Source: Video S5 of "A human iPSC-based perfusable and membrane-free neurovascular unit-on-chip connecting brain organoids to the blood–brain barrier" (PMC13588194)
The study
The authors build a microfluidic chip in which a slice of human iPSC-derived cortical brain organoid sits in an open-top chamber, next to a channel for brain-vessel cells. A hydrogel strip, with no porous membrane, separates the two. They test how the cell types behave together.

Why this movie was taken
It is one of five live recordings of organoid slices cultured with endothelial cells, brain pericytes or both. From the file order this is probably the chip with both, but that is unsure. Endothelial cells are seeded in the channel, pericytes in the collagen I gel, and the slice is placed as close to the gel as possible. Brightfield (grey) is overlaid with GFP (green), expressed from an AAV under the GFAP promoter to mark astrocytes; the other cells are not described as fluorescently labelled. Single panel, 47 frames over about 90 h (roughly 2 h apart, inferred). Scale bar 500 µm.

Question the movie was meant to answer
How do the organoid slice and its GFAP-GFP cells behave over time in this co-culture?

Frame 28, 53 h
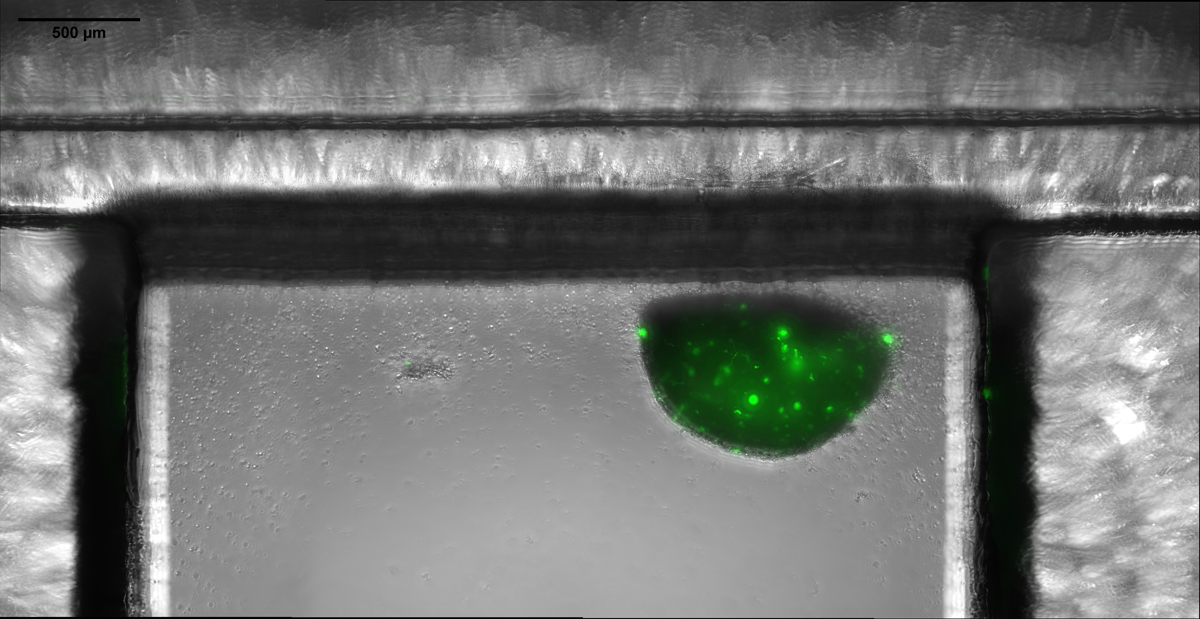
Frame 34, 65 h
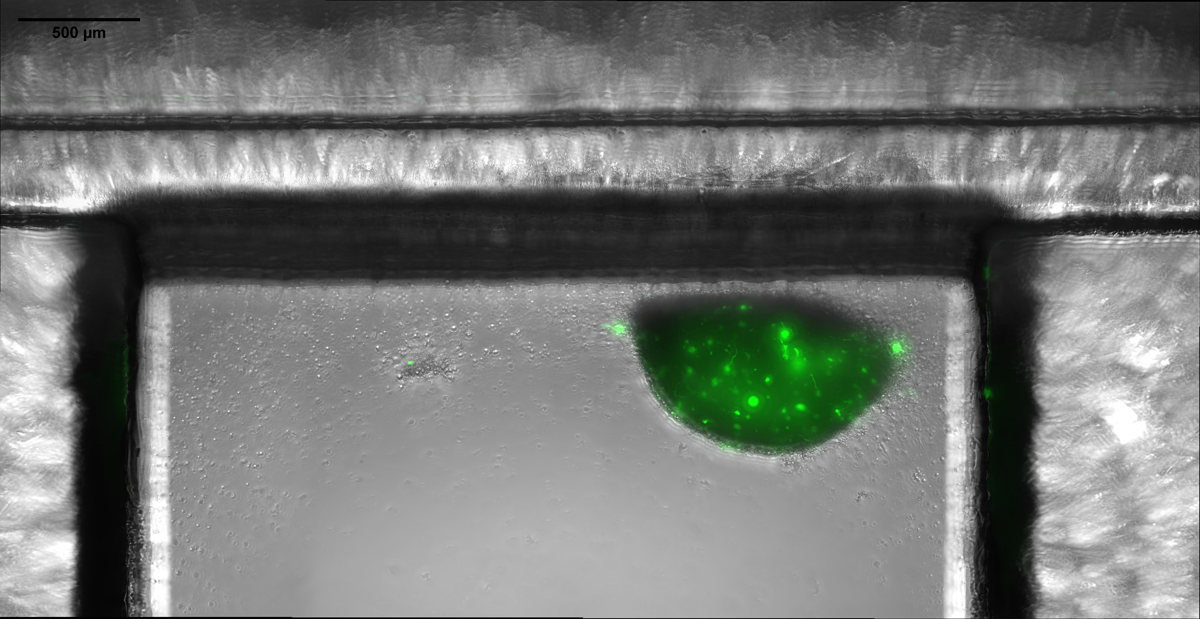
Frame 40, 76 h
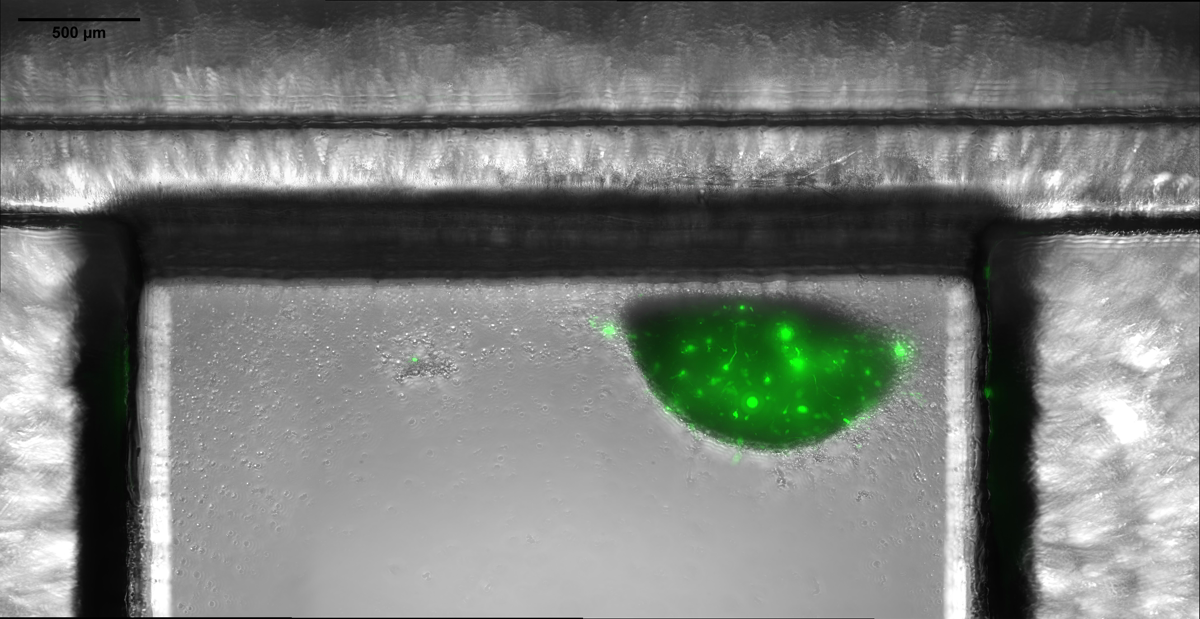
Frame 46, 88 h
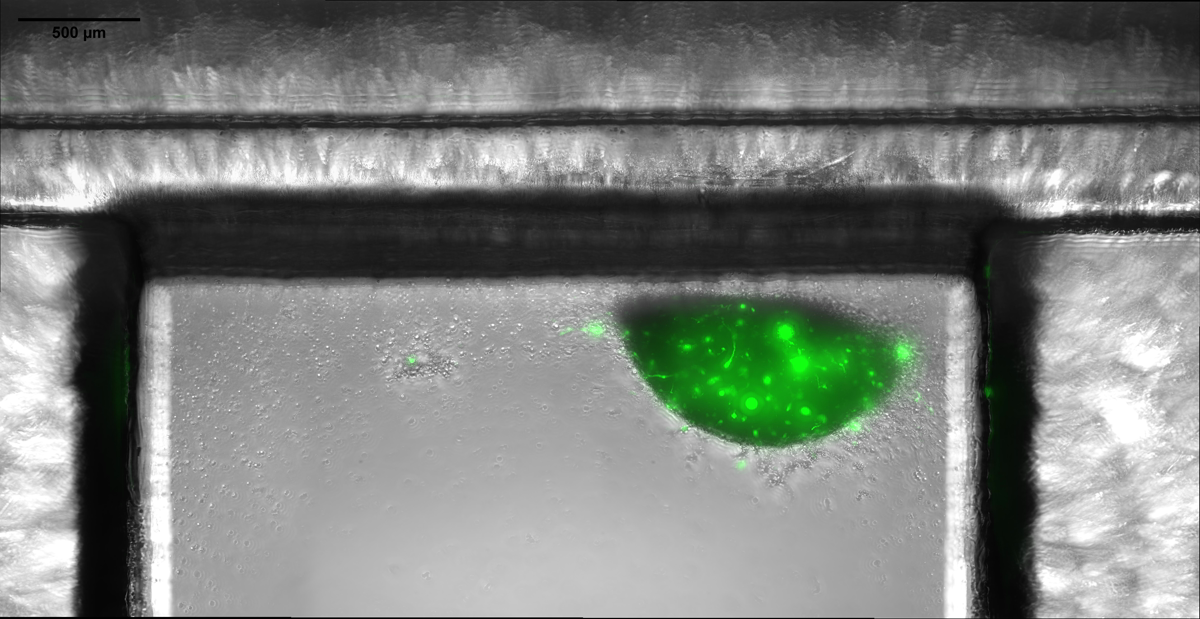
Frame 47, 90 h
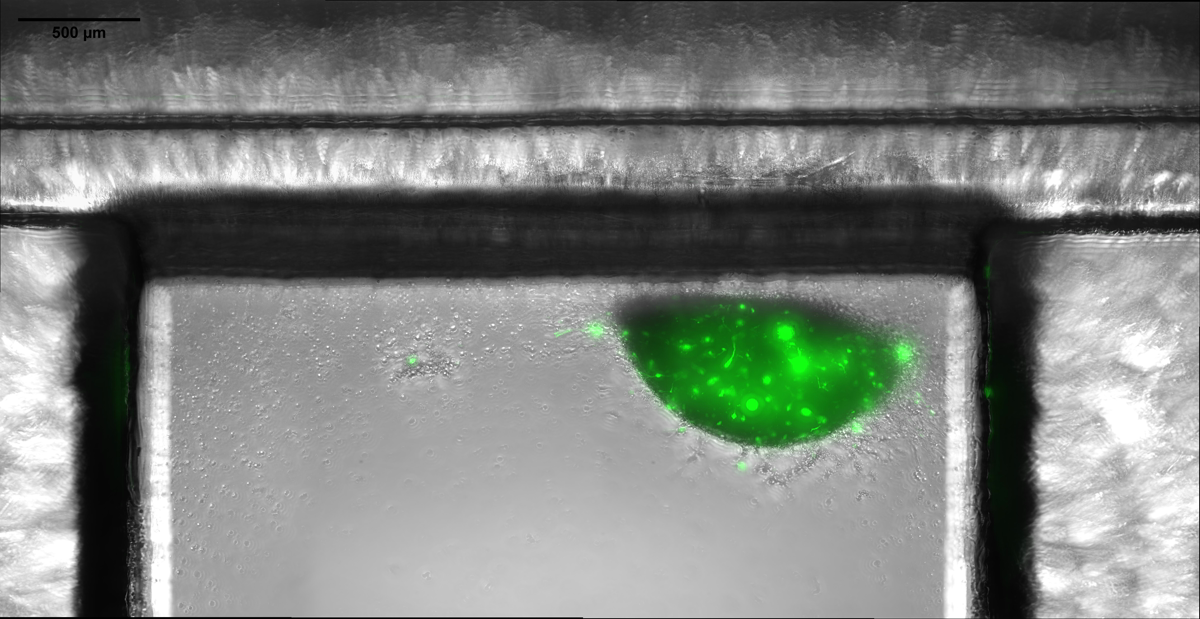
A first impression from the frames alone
A labelled cell body follows its leading process toward the slice margin in steps. Frames, as recorded in the notes: the process lengthens toward the margin, then the bright body follows, about 100 µm in all from 76 to 90 h, with most displacement after 82 h and rounding during the last step. Established knowledge: process extension followed by body translocation is typical of migrating neurons, and outer radial glia also jump along a process; radial glia can express GFAP. Inference: the GFAP reporter may be following a progenitor or a mixed-identity cell rather than an astrocyte.

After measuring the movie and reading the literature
Labelled cell glides toward organoid edge behind process
In a human brain-organoid slice, one GFAP-reporter cell grew a thin arm toward the slice edge and then moved its body about 0.1 mm along it; six other labelled cells in the five movies clearly moved in a similar process-led way, not all of them toward the edge.

What the claim about cell identity needs cannot be tested here: no marker, no division at the end of the run, no fast imaging. What follows is movement only, in one cell.

That movement is real. On the left flank of the slice a GFP-positive cell grows a thin process toward the edge and its bright body then travels along it, about 101 µm from frame 40 to 47 (76 to 90 h). After subtracting its neighbours' motion 91 µm remain, against a median of 9 µm for labelled cells. The chamber held still to within 0.7 px.

Three details need correcting. The process began near frame 35 and was not steady: 82 µm at frame 39, 50 µm at frame 40, then regrowth. 'In steps' is not shown: the body creeps at 3-6 µm per interval, then moves 12, 23, 33 and 21 µm without a pause. And the starting body was not one clean soma: a blurred spot stays behind, its light already present by frame 37. A second, deeper cell is the simplest reading; a sister cell is possible.

The body rounds in the last frame, but no division is seen before the movie ends. The published test for an outer radial glial jump is 20 µm/h or more with rounding, then division or prolonged rounding (PMC7467727). The fastest 2 h mean here is 16.5 µm/h, and travel lasts at least 6 h. A neuron with reporter leak also fits. A migrating glial cell is the plainest account: mouse astrocyte progenitors move with leading processes and tend toward the surface (PMC9630450).

The behaviour is not special to this cell, though it is less common than the first count suggested. Across five movies 36 tracks exceed 60 µm in 14 h. On inspecting all of them, 7 are clearly process-led, at least one in each movie; at least 6 in s004 are a turning tissue lobe. Of the 7, five point outward and two inward, so no rule of travel to the margin follows. With no slice-alone movie, a role for vessel cells is untestable.

The paper reports migration of GFAP-GFP cells in Videos S1-S5 in general and defers measurement. Supplementary Fig. 3C appears to show this chip, not this cell; Fig. 2 shows unlabelled migration. Fig. 5 was available only as a legend. The finding is a clear single example of known process-led migration. The caution that a GFAP reporter may mark progenitors is fair, but this movie adds no evidence for it. Imaging every 5-10 min, then staining the same cell for HOPX, SOX2, DCX and AQP4, would decide.

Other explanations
1) Outer radial glia-like progenitor translocating before division: about 0.15. For: single long leading process, fast late phase, rounding in the last frame. Against: published criterion is 20 µm/h or more with rounding, then cytokinesis or a prolonged rounded state (PMC7467727); here the fastest 2 h mean is 16.5 µm/h, travel lasts at least 6 h, 0 divisions seen. The movie ends at the rounding and a short jump could hide between frames, so not excluded.
2) Migrating neuron with reporter leak: about 0.2. For: process extension then soma translocation is the neuronal pattern (PMC11790904, abstract only); GFAP mini-promoter AAVs can be ectopically active in neurons (mouse retina, PMC9527291, abstract only). Against: no neuronal marker; pattern also fits glia.
3) Division or separation at frames 43-45, one daughter left and one moving: about 0.05. For: blurred residue. Against: residue is out of focus and its flux is already fitted at frame 37, favouring a separate deeper cell.
4) Two cells mistaken for one throughout, with no true travel: under 0.05; frames 44-47 show one bright peak at successive positions with its process. Two overlapping objects at the start is likely.
5) Drift, passive flow or display scaling: rejected for this cell. Passive flow does explain at least 6 s004 tracks.

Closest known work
PMC9630450 (opened, passages) is nearest: mouse cortical astrocyte progenitors migrate with leading processes, faster than radially migrating neurons, turning often but tending to the surface; 15 of 17 clones became GFAP+. Same: process-led fast movement toward a surface. Differs: mouse embryo, frequent turning, fate traced. PMC13588194 (source, opened): GFAP-GFP cell migration in general, not this cell or its kinetics. PMC7467727 (opened, passages): human outer radial glia jump along a primary fibre, then round and divide. Differs: faster criterion, division seen. PMC2951355 (opened, passages): human progenitor cultures; long-process GFAP-isoform-positive radial glia were non-migratory, small uni- or bipolar cells moved at up to 10 µm/h led by a process. PMC9527291 and PMC11790904 (abstracts only): GFAP-AAV leak in retinal neurons; neuronal soma translocation. What is left as new: only the timing and distance of one unidentified reporter-positive cell in a human organoid slice on a chip.

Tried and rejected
Drift and shared flow for this cell: too small. Saltation: no pause. One simple soma: rejected by the residual spot and fit; frames 40-42 fits are unstable. Dating the residue from a fixed site: inconclusive, since the cell and tissue crossed it. Reading all 36 large-displacement tracks as migrating cells: rejected, at least 6 in s004 are a turning lobe and most others show no clear process. s002 tracks #65 and #6 may be the same cell in sequence. A general margin-ward rule: not shown (19 tracks outward, 13 inward, of 36; at least 5 inward ones are the s004 lobe). Re-tracking the s004 mover by peak follower failed; it rests on the linker and the eye. Process-led scoring was by one unblinded reader.

